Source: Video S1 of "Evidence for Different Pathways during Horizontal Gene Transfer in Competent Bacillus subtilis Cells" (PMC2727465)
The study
The authors test which recombination proteins competent bacteria need to process chromosomal, plasmid or viral DNA taken up from outside, and use fluorescent fusions to see where these proteins are in the cell.

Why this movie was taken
Earlier work had described filamentous GFP-RecA structures, called threads, in competent cells given chromosomal DNA. The caption describes a cell grown to competence containing such a thread, 15 min after addition of chromosomal DNA. The cells carry a functional GFP-RecA fusion (xylose-inducible, with the native recA deleted). The first frame shows a membrane stain outlining the cells; the other frames show GFP-RecA fluorescence. Single greyscale panel, widefield fluorescence, cells on an agarose pad, 1 min between images, played at 6 frames/s. No clock or scale bar is visible in the frames supplied. The file has 38 frames; whether each is a separate time point is unsure. The caption cites Figure 1C, probably meaning Figure 2C, left panel.

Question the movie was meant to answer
Does the GFP-RecA signal in the cell change from minute to minute, and if so, how and where?

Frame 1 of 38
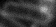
This rod-shaped *Bacillus subtilis* cell comes from a culture grown to competence, the state in which the bacterium can import DNA from outside, and it met chromosomal DNA about 15 min ago. From other work, the uptake machinery sits mostly near a cell pole and passes one DNA strand through the membrane, while the other is degraded. RecA polymerises on that single strand with ATP bound, helped by loading proteins that displace single-strand-binding protein, then searches the chromosome for a matching sequence and drives strand exchange. A thread could therefore be RecA working between the entry pole and the nucleoid, though fluorescence alone cannot show whether DNA lies along its whole length.

At this point only the membrane is reported: stained envelope encloses a dark, elongated cytoplasm, with other cells pressed close alongside. I see no clear septum crossing the cell, so it looks like a single compartment, as expected for competent cells, which hold back division. The intense patch near one end is stain, probably where membranes of touching cells overlap, and must not be read as RecA. The GFP-RecA frames will test whether the thread is a fixed scaffold or a polymer that grows, shrinks or moves within minutes.

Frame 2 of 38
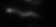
In this competent cell, much of the visible RecA is in one polar assembly with a thread leading away from it. GFP-RecA forms a compact, brightest focus just inside one pole, and a weaker, gently bent thread runs from it through roughly two-thirds of the cell, fading before the opposite pole. The rest of the cytoplasm is dim, so the freely diffusing pool gives little signal by comparison. The focus probably marks RecA gathered where DNA enters, with the thread as polymer reaching toward the nucleoid. A polar RecA store is also possible, since neither the uptake machinery nor DNA is labelled. The thread's apparent width is blur-limited, so one filament cannot be told from a bundle.

The membrane-stain patch near the other end has no GFP-RecA counterpart, which supports the earlier reading. The switch from membrane to GFP signal is not a RecA response; this frame is the baseline for judging growth or movement.

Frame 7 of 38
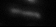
RecA is rearranging along the cell, losing its polar concentration while the thread persists and changes shape, so the assembly is not a fixed scaffold. The polar GFP-RecA focus stays compact at first, then shifts inward and weakens until it is no brighter than the thread. Meanwhile the thread's bends change: it arches near the pole, then lies almost straight, and its far end becomes better defined, with a small bright spot at the tip. Both ends move away from the starting pole by about a tenth of a cell length, so the structure keeps nearly its full length as it advances. The neighbouring cell's signal makes no such lasting shift, so drift is an unlikely cause.

The thread has probably slid inward with flexible DNA, or lost RecA at the polar end while adding it at the far tip, perhaps as ATP hydrolysis releases subunits. The movie cannot distinguish these. Changing focus blurs several images and could exaggerate the dimming of the focus, but simple bleaching should have weakened the thread too.

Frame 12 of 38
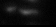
RecA has separated into two assemblies, so the thread can break apart within minutes and is not one continuous scaffold. The thread first kinks between its polar part and the rest. A dim gap then opens there and persists, leaving a compact polar patch and a longer mid-cell segment. The patch shifts back toward the pole, while the segment arches, straightens and becomes brightest in its pole-facing half as its far end fades. The spot noted earlier at the far tip was therefore transient, and the polar assembly was not used up.

RecA probably dissociated at the gap, since ATP hydrolysis weakens its hold on DNA, and subunits may have rebound or bunched at mid-cell, perhaps over the nucleoid. Homology search or strand exchange there is possible, but no DNA is labelled. A stretch bending out of focus could mimic a break, although the gap's persistence makes that less likely; a thin residual link could still be too dim to see.

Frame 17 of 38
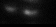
RecA at mid-cell is condensing into a compact mass, while the separate polar assembly persists. The first step is loss at the far end: the GFP-RecA segment shortens by about a third from that side, while its pole-facing end hardly moves. That end then pulls away from the polar patch, widening the gap, and becomes a bright focus. A weaker, bent tail points toward the opposite pole; it partly re-extends over the later images, so the far end did not simply continue to disassemble. The lasting gap strengthens the case for a real break, although a link too faint to detect remains possible.

Much of the shortening is probably RecA leaving the DNA: total mid-cell signal drops from about 2.0 to 1.4 times that of the polar patch within two images, then partly recovers as the tail returns. Folding or a tilt in depth could also contribute. Gathering into the focus has less support, because its peak gains on the polar patch only in the last image, whose grain suggests stretched display scaling. This could accompany homology search or strand exchange, but neither can be identified here. The polar patch shows no matching loss, so it is not clearly the source.

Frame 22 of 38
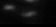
RecA's mid-cell condensation was short-lived: the compact focus has loosened into a more even, elongated assembly, so the earlier condensing was not a lasting collapse of the thread. GFP-RecA first loses its sharp contrast between focus and bent tail, then extends back toward the polar patch. The brightest region finally lies near the middle of the segment rather than at its pole-facing end. The gap persists, with no visible reconnection.

The polar assembly also pivots, its tilt reversing and then levelling, and shifts slightly toward one side of the cell while the mid-cell segment shifts toward the other. Simple stage drift cannot produce these opposite motions, though slight cell rotation could contribute. The two assemblies therefore appear to move at least partly independently.

RecA is probably exchanging between neighbouring DNA sites, or a folded filament is opening out. The mid-cell signal falls relative to the polar patch, which argues against uniform bleaching, but loss of focus could contribute, and net transfer to the pole is unproven.

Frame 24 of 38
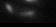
The polar RecA assembly turns sharply within about two image intervals while remaining separate from the mid-cell assembly, so it is mobile at the pole and not rigidly fixed along the cell axis. Its GFP-RecA signal first shortens and tilts, then becomes a narrow bar angled steeply across the cell, its inner end pointing toward the mid-cell segment. Its centre barely moves and the mid-cell segment does not turn with it, which excludes in-plane rotation of the whole cell. The cell rolling about its long axis could still expose a tilt previously hidden in depth.

The mid-cell RecA reaches slightly further poleward as its far end draws back, and its brightest part now lies toward that far end. A dim gap remains, so the two assemblies have not visibly rejoined. The polar bar probably pivots around a tether, perhaps DNA at the uptake site, or is remodelled by subunit exchange. The general brightening, also seen in the neighbouring cell, suggests changed display scaling and is not evidence of new RecA.

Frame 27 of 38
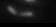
The polar RecA assembly is moving inward and realigning toward the mid-cell assembly, so the two are approaching each other again after their separation. The polar GFP-RecA bar first sends a faint tail toward mid-cell, then, mostly in the last step, lies at a shallower angle with both ends farther from the pole. It is slightly longer and more evenly bright, and it has lost its lead in brightness over the mid-cell segment. That segment bends and straightens but keeps nearly the same position, as does the neighbouring cell's signal, so drift does not explain the approach.

The gap narrows greatly, but a dim notch remains, and blur could create the weak signal across it; rejoining is not shown. Movement of the outer end weakens my earlier idea of a pivot around a fixed polar tether. RecA may be sliding along with flexible DNA, or dissociating at the polar end while adding inward. A faint DNA-RecA link could have persisted throughout. Defocus in the penultimate image makes its dimming unreliable.

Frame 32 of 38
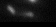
The two RecA assemblies separate again instead of rejoining, so their approach was a reversible excursion. The change is greatest at mid-cell: the pole-facing half of the GFP-RecA segment fades progressively, leaving a shorter, dimmer patch with a faint haze across the widened gap, which roughly doubles. The polar bar stays compact and regains its brightness lead. It swings steeper, then shallower, then partly back within successive images, while its inner end withdraws slightly toward the pole.

RecA has probably dissociated from the pole-facing stretch at mid-cell, or that polymer has moved out of the focal plane. The polar bar's apparent brightening comes from display scaling, because the background grain rises with it; judged against that grain both assemblies weaken, mid-cell more. The greater mid-cell loss argues against uniform bleaching alone, and nothing here shows RecA moving to the pole. A tilt of the focal plane along the cell could still exaggerate the difference. The haze could be sparse RecA on connecting DNA, or only blur. The repeated swings suggest a flexible or loosely tethered polar assembly, without showing steady directed transport.

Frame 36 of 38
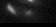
RecA is being lost from mid-cell while the polar assembly persists, so the two assemblies now have different fates. The mid-cell GFP-RecA segment keeps its shape for one image, then shifts toward the polar bar by about a tenth of a cell length at nearly full length, leaving only a narrow dim gap. The whole image is dimmer there, and the segment has lost little relative to the bar. The real loss comes one image later: the segment falls back from the bar, shrinks to a faint, rounded patch, and its signal relative to the bar drops by about a third. It recovers only slightly. The approach was again brief and produced no visible rejoining. The polar bar flexes, then straightens, ending slightly longer and far brighter than the patch.

RecA has probably dissociated from much of the mid-cell DNA, as ATP hydrolysis allows. Disassembly after strand exchange would look like this, but so would an abandoned search. A filament merely turned end-on should concentrate its signal, so the dimness favours real loss, although defocus could contribute. The polar bar, in the same cell, holds steady through the drop, which argues against bleaching or display scaling as the cause. Its lengthening is too small to show that it received the lost RecA.

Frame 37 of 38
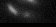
The RecA left at mid-cell stays sparse and does not rebuild a thread, while the polar assembly persists as an ordered bar. The polar bar moves inward along the cell, its outer end weakening as its inner end advances, and the faint GFP-RecA patch shifts toward the pole, so the gap narrows by about half without visible rejoining. The two assemblies move in opposite directions along the cell, so simple drift cannot explain the approach. A small sideways shift is shared by bar, patch and the neighbouring cell's signal, and is probably drift.

The polar bar has probably slid inward with flexible DNA, or lost RecA at its outer end while gaining it at the inner end; one image step cannot separate these. The patch may be residual RecA on mobile DNA. Its peak stays at about half that of the bar, so no clear further loss can be read from this step. Its continued weakness fits the earlier net dissociation. As earlier approaches reversed, this one is not evidence of directed transport.

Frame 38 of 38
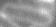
The RecA assemblies have not dissolved here: this image reports the membrane again, so the loss of the polar bar and mid-cell patch is a change of channel and says nothing about RecA. The stained envelope again encloses a darker cytoplasm without a clear septum, and the patch near the pole opposite the RecA bar is still there. This is a separate membrane image and not the opening one repeated: the cell sits slightly displaced, stain now also stands out at the bar's end of the cell, and the envelope contrasts less with the cytoplasm. Pole-to-pole length is unchanged to within roughly a twentieth, so if the image was taken last, the cell neither elongated much nor divided.

The outline helps place the last RecA signal, though the two channels may be misaligned by a fraction of a cell width. The polar bar ran obliquely inward from close to the envelope at one pole, and the faint patch lay near mid-cell, both apparently within one compartment, so a septum is unlikely to explain their gap.

The last informative state is therefore the previous image. Across the movie, RecA changed from a polar focus with a long thread into a mobile polar bar and a sparse mid-cell remnant, with reversible approaches between them. This fits a dynamic polymer, probably on DNA, though strand exchange and its completion were not shown.

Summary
In competent *B. subtilis*, imported DNA enters the cytosol as a single strand, mostly at one pole (PMC10564135). From other work, RecA polymerises on that strand with ATP, searches the chromosome and drives strand exchange; ATP hydrolysis lets RecA dissociate. Times below assume each fluorescence frame is one minute, counted from the first GFP-RecA frame, about 15 min after DNA was added.

At 0 min RecA formed a polar focus with a thread spanning about two-thirds of the cell. By 5 min the focus had faded to thread level and the whole thread had moved inward. A gap opened at about 7 min and by 10 min polar and mid-cell assemblies were distinct. The mid-cell RecA shortened from its far end, was compact by 15 min and loosened by 20 min. The polar assembly became a steep bar by 22 min, approached mid-cell around 25 min, then withdrew. From 30 to 35 min mid-cell RecA dwindled to a faint patch while the bar persisted.

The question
Yes: GFP-RecA changes from minute to minute in shape, position and distribution. The thread separates between frames 7 and 12, mid-cell RecA condenses and loosens (12–22), the polar bar turns (22–24), the assemblies approach and part (24–32), and much of the mid-cell signal is lost, most abruptly between frames 34 and 35. Opposite movements of the two assemblies rule out simple drift.

It answers "how" only partly. Subunit exchange, sliding with DNA, cell rolling and focus changes are not fully separable. Display scaling rises through the movie while overall signal fades, so only brightness ratios within one image are safe: mid-cell signal goes from about twice that of the polar assembly (frame 12) to roughly 0.6 times (frames 35–37). Without labelled DNA or a recombination readout, homology search and strand exchange remain inferences.

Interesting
The two assemblies have different fates: polar RecA outlasts most mid-cell RecA. Polar RecA may be sustained by DNA entry, while mid-cell filaments finish or abandon their search. I am fairly sure of the difference, but not its cause. Fluorescent imported DNA has been seen together with filamentous RecA in fixed cells (PMC6156202); doing this live, with labelled uptake proteins, focal stacks and homologous versus non-homologous DNA, would test the idea.

The polar bar stays nearly straight and similar in length while swinging (frames 24 to 32), whereas mid-cell RecA repeatedly changes shape. The bar could be a stiff filament or bundle, loosely tethered. At double-strand breaks, RecA threads appear to be bundles, remodel within about 20 s and lose much of their dynamics without ATPase activity (PMC9769622), so one-minute images probably miss intermediate steps here. Confidence is moderate, because tilt in depth alters apparent length. Faster three-dimensional imaging, photobleaching recovery and the ATPase mutant in competent cells would test this.

The cell shows little elongation and no clear septum between the separate membrane images in frames 1 and 38. If frame 38 is a late image, this fits the inhibition of elongation and division known in cells escaping competence (PMC4474612), though agarose conditions or light damage could also slow growth. Confidence is low. Timestamped imaging beside non-competent cells would test it.

